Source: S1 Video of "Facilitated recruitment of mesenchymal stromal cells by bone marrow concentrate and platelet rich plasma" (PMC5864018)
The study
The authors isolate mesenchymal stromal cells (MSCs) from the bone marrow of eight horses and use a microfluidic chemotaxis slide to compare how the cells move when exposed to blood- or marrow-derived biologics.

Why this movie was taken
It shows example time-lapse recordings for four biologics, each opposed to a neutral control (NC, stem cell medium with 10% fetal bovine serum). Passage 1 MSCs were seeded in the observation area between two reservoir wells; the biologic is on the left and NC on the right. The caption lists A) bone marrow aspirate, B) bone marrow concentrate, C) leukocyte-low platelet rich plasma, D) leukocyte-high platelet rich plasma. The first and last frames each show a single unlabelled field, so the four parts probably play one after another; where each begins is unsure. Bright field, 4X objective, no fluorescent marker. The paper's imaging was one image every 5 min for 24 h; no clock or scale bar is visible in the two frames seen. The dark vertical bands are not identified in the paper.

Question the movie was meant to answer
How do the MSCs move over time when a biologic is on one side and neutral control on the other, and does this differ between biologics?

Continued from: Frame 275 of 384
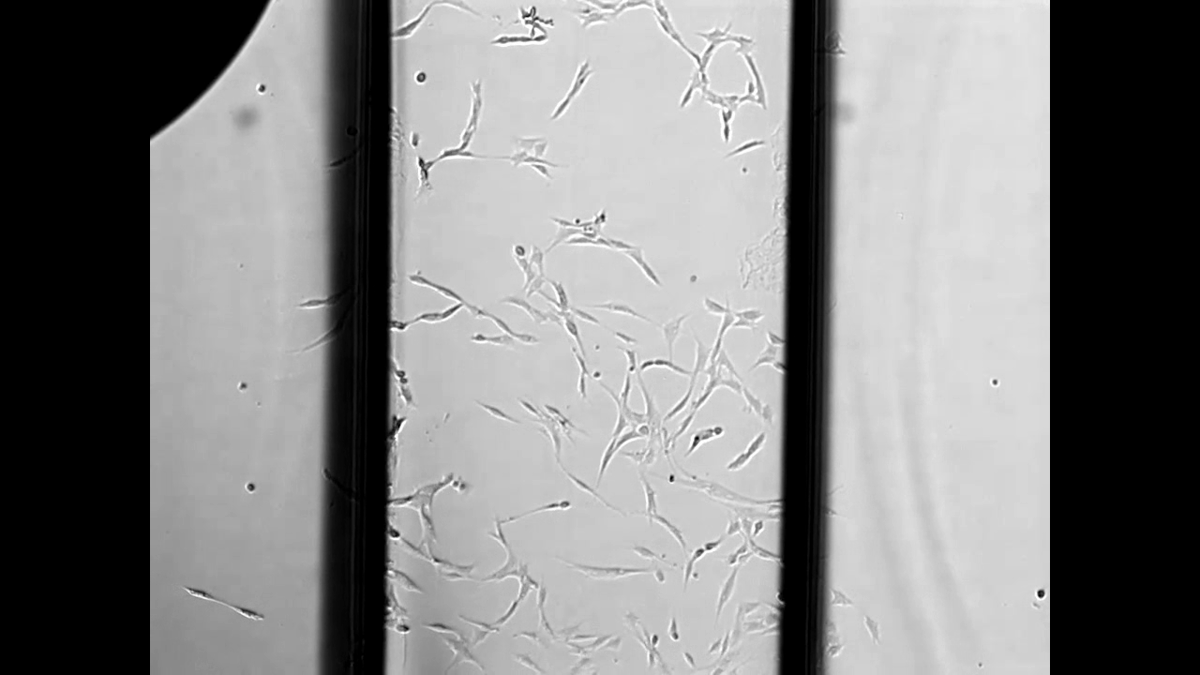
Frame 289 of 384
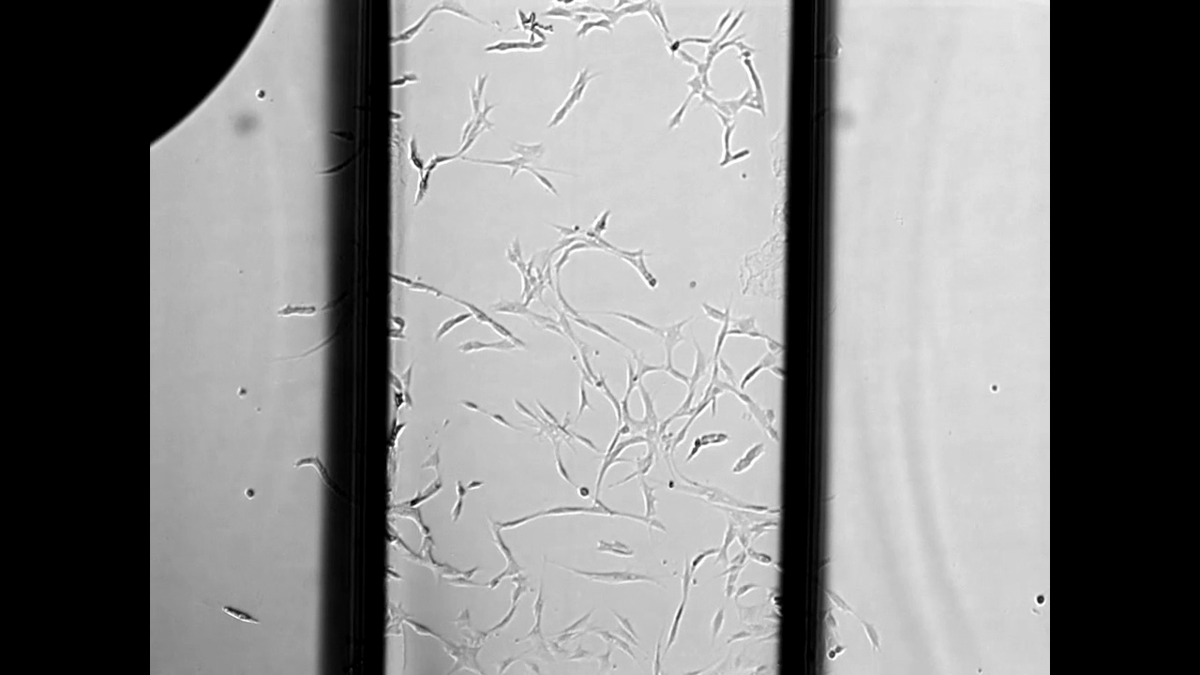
The MSC network is turning over: contacts hold in some places while chains elsewhere break and re-form. Beside the biologic border, two chains turn beaded almost together early on and split into short cells; one cell rounds, respreads, and by the end a long chain again reaches the border. Loss of adhesion and actomyosin retraction could cause this, though mitosis may contribute. Meanwhile the upper ring persists, and lower mid-field cells join into a long arched chain.

Biologic-side entry progresses modestly. The mid-border cell shortens, then its body moves farther inward, trailing a tail, and a cell below extends a bent process into the compartment, so slow entry is continuing. The isolated cell's bridged ends merge into one short spindle, favouring a single stretched cell over two daughters.

Division probably continues: two lower-field cells compact and are replaced by small, closely paired cells. Two round bodies also appear among the control-side cells, so this side is not quiet.

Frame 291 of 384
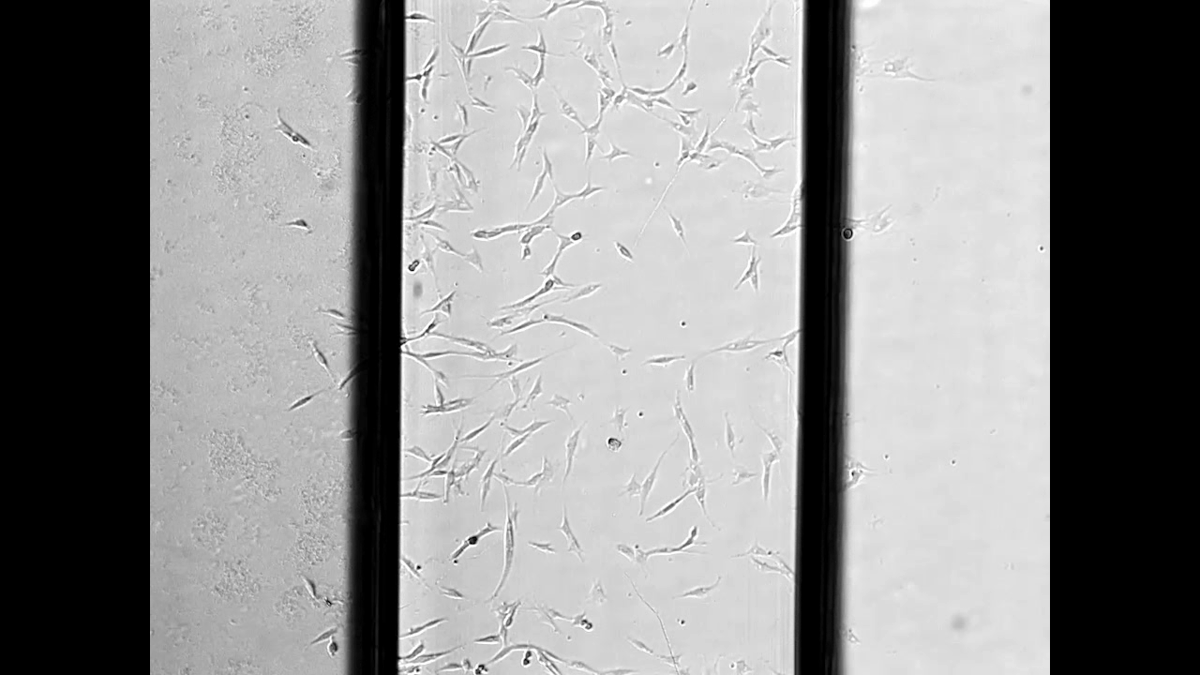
Another abrupt cut brings in a different MSC population; the earlier network's stillness just before it is a repeated image, not cells at rest. This third cut starts a fourth scene, which supports one part per biologic. By caption order it should be leukocyte-high platelet-rich plasma, though no label confirms it.

These MSCs are attached and spread as spindles, triangles and stars with thin processes, some already in chains and loose clusters. Most point in mixed directions, but beside the middle of the biologic border several long cells already lie across it, pointing to the compartment. The cells are denser toward that border, and roughly ten spread cells sit inside the compartment against about three or four along the control side. If this is the recording's start, that asymmetry and local alignment are inherited from seeding or movement before imaging, so only later change can count as attraction.

Granular patches cover the biologic floor, probably settled platelet aggregates, leukocytes or fibrin; they could release factors locally as well as feed a gradient. Several dark round bodies, some paired, lie among the MSCs and may be dividing, loosely attached or dying cells.

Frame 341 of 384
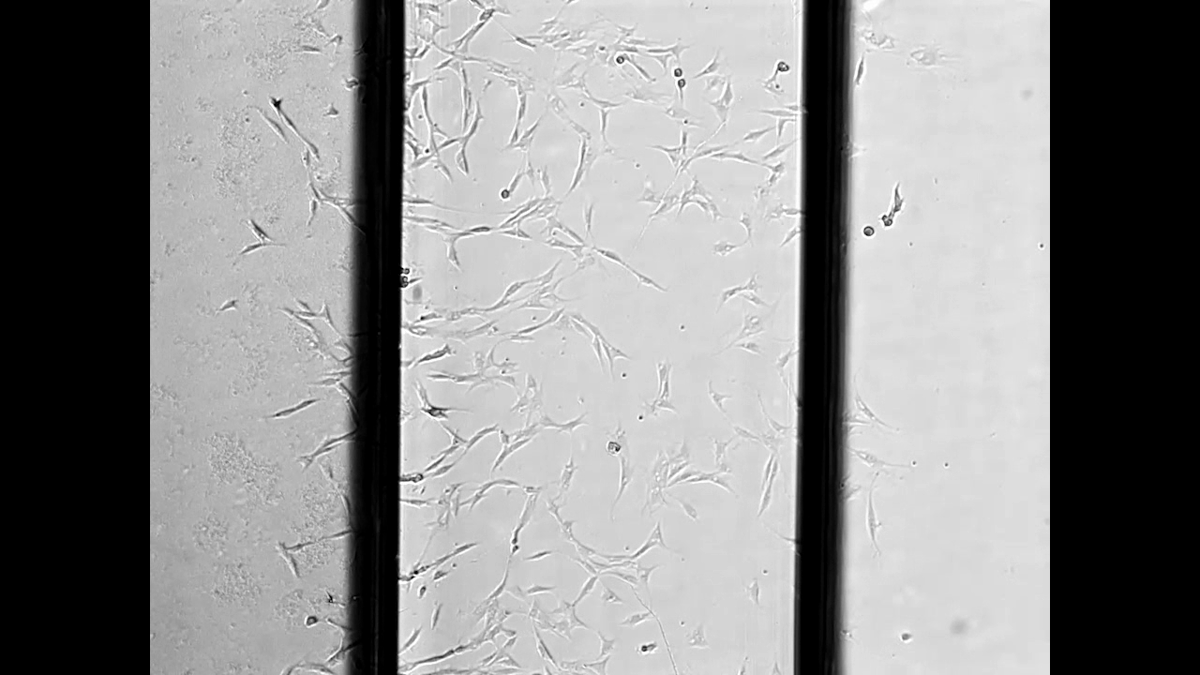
The MSCs are entering the biologic compartment in growing numbers while the population divides. The roughly ten cells there become about twenty-five, with most of the gain in the second half, when a cluster of elongated cells builds up mid-border and others extend inward lower down. Two cells can be followed in from the upper border as they crawl deeper, so migration does contribute. In the observation area, the long strands lying across the middle of that border were there at the start and become only slightly better aligned, so they are weak evidence for a new response to the gradient. The control side also gains several cells, though the added cell cover is several times larger on the biologic side; chemotaxis is plausible, but chemokinesis and crowding remain.

Dark round bodies and tight doublets appear briefly at changing sites, most numerous about two-thirds through, and slim cells often follow. These are probably mitoses, perhaps supported by platelet growth factors. One mid-field round body persists throughout, so it is more likely dead or debris. In the biologic compartment, a compact cell becomes a dumbbell and then two slim cells past midway, so division contributes there too. The granular patches stay put, suggesting firmly settled material.

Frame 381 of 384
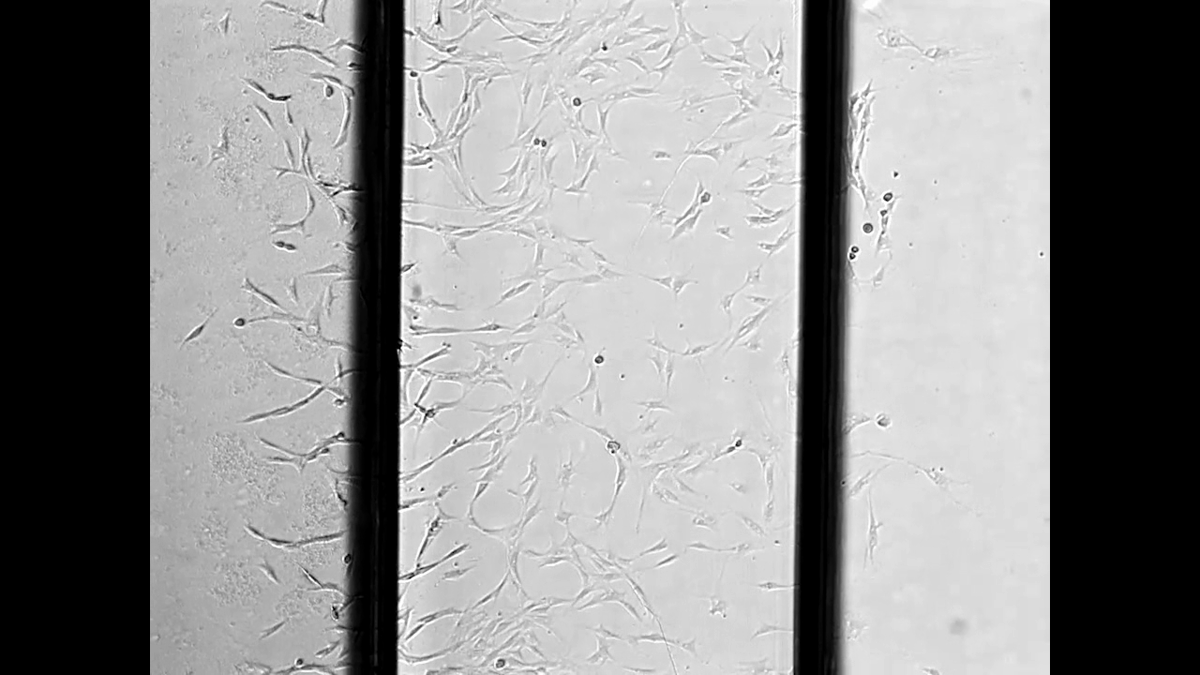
The MSCs keep building up on the biologic side, now as a band of long cells stretching inward from much of that border. The roughly twenty-five cells become nearer forty, and cell cover there rises steadily, about 1.6-fold, rather than in a burst. Their long axes turn more toward the compartment's interior, and an isolated cell crawls farther out early and then stays there, which strengthens the case for directed migration. Yet in the observation area the strands running to the border mostly hold position, so alignment there is not the same as steady travel. Cells may be spaced along shared tension or guided by neighbours.

Division clearly contributes to the gain. Several biologic-side cells round into doublets that are replaced by slim spindles, and another spindle ends as a tight pair, probably daughters.

The control side is not quiet: from midway a chain assembles along its upper border, and a rounded cell lower down spreads and elongates. Overall asymmetry favours the biologic, but its head start and proliferation keep chemotaxis plausible rather than proven.

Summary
MSCs crawl by extending actin-rich protrusions, gripping the substrate and retracting the rear; diffusing factors can bias protrusion or simply raise motility. Abrupt cuts, just before frames 55, 177 and 291, separate four populations, probably matching the caption order. Many frames repeat the one before: the parts hold only about 23, 36, 48 and 28 distinct images, not the 289 expected from 24 h at 5-min intervals, so frame numbers give order but no speed, and the parts may not cover equal times.

In the first part (1–53), spread cells elongated, exchanged contacts, divided and dispersed towards both sides from early on. In the second (55–175), cells first left both ways, then accumulated on the biologic side (105–153), with a burst of divisions there adding to the gain by 175. In the third (177–289), short spindles multiplied and joined into a branching network, while only a few cells entered the biologic compartment. In the fourth (291–381), biologic-side cells rose steadily from about ten to nearly forty, increasingly pointing inward, and fewer accumulated on the control side. Round doublets followed by slim cells suggest that proliferation ran alongside migration in every part.

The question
The movie answers this partly. MSCs moved in all four parts, and their distribution differed. Biologic-side accumulation was strongest in the fourth part, probably leukocyte-high plasma (291, 341, 381), and clear in the second, probably marrow concentrate (105, 153). It was weak in the third, probably leukocyte-low plasma (227–289), and not convincing in the first, probably marrow aspirate (1–53).

Accumulation is not proof of chemotaxis. The second and fourth populations began with cells already in the biologic compartment, division added cells, and the control's serum could also attract. One unlabelled example each cannot rank biologics; tracked directionality and replicates are needed.

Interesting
1. In the third part, separate MSCs became a branching network with a lasting ring, closed by about frame 251 (177–289). Adhesion plus actomyosin tension could outcompete dispersal, or rising density could suffice. I am confident of the network, unsure of its cause. Test by varying seeding density and inhibiting myosin II or blocking N-cadherin.

2. In the fourth part, MSCs beside the middle of the biologic border already lay across it at the first image and kept doing so (291–381), whereas cells inside the biologic compartment turned inward only later (341–381). The first could reflect neighbour guidance, tension along matrix or exposure before imaging; the second fits gradient-oriented polarity better, or simply crowding outward from the border. I am fairly sure of the alignments, not of their causes. Test with a uniform dose of the biologic, and with matrix and focal adhesion staining.

3. Rounding and doublets recurred on the biologic side, including at least three near-simultaneous divisions beside its border in the second part (frames 155–169). Local growth factors might raise division and so mimic attraction. Division is nearly certain; local enhancement is speculative, since cells in the observation area and on the control side divide too. Test with EdU or a cell-cycle reporter, lineage tracking, and a mitotic block.

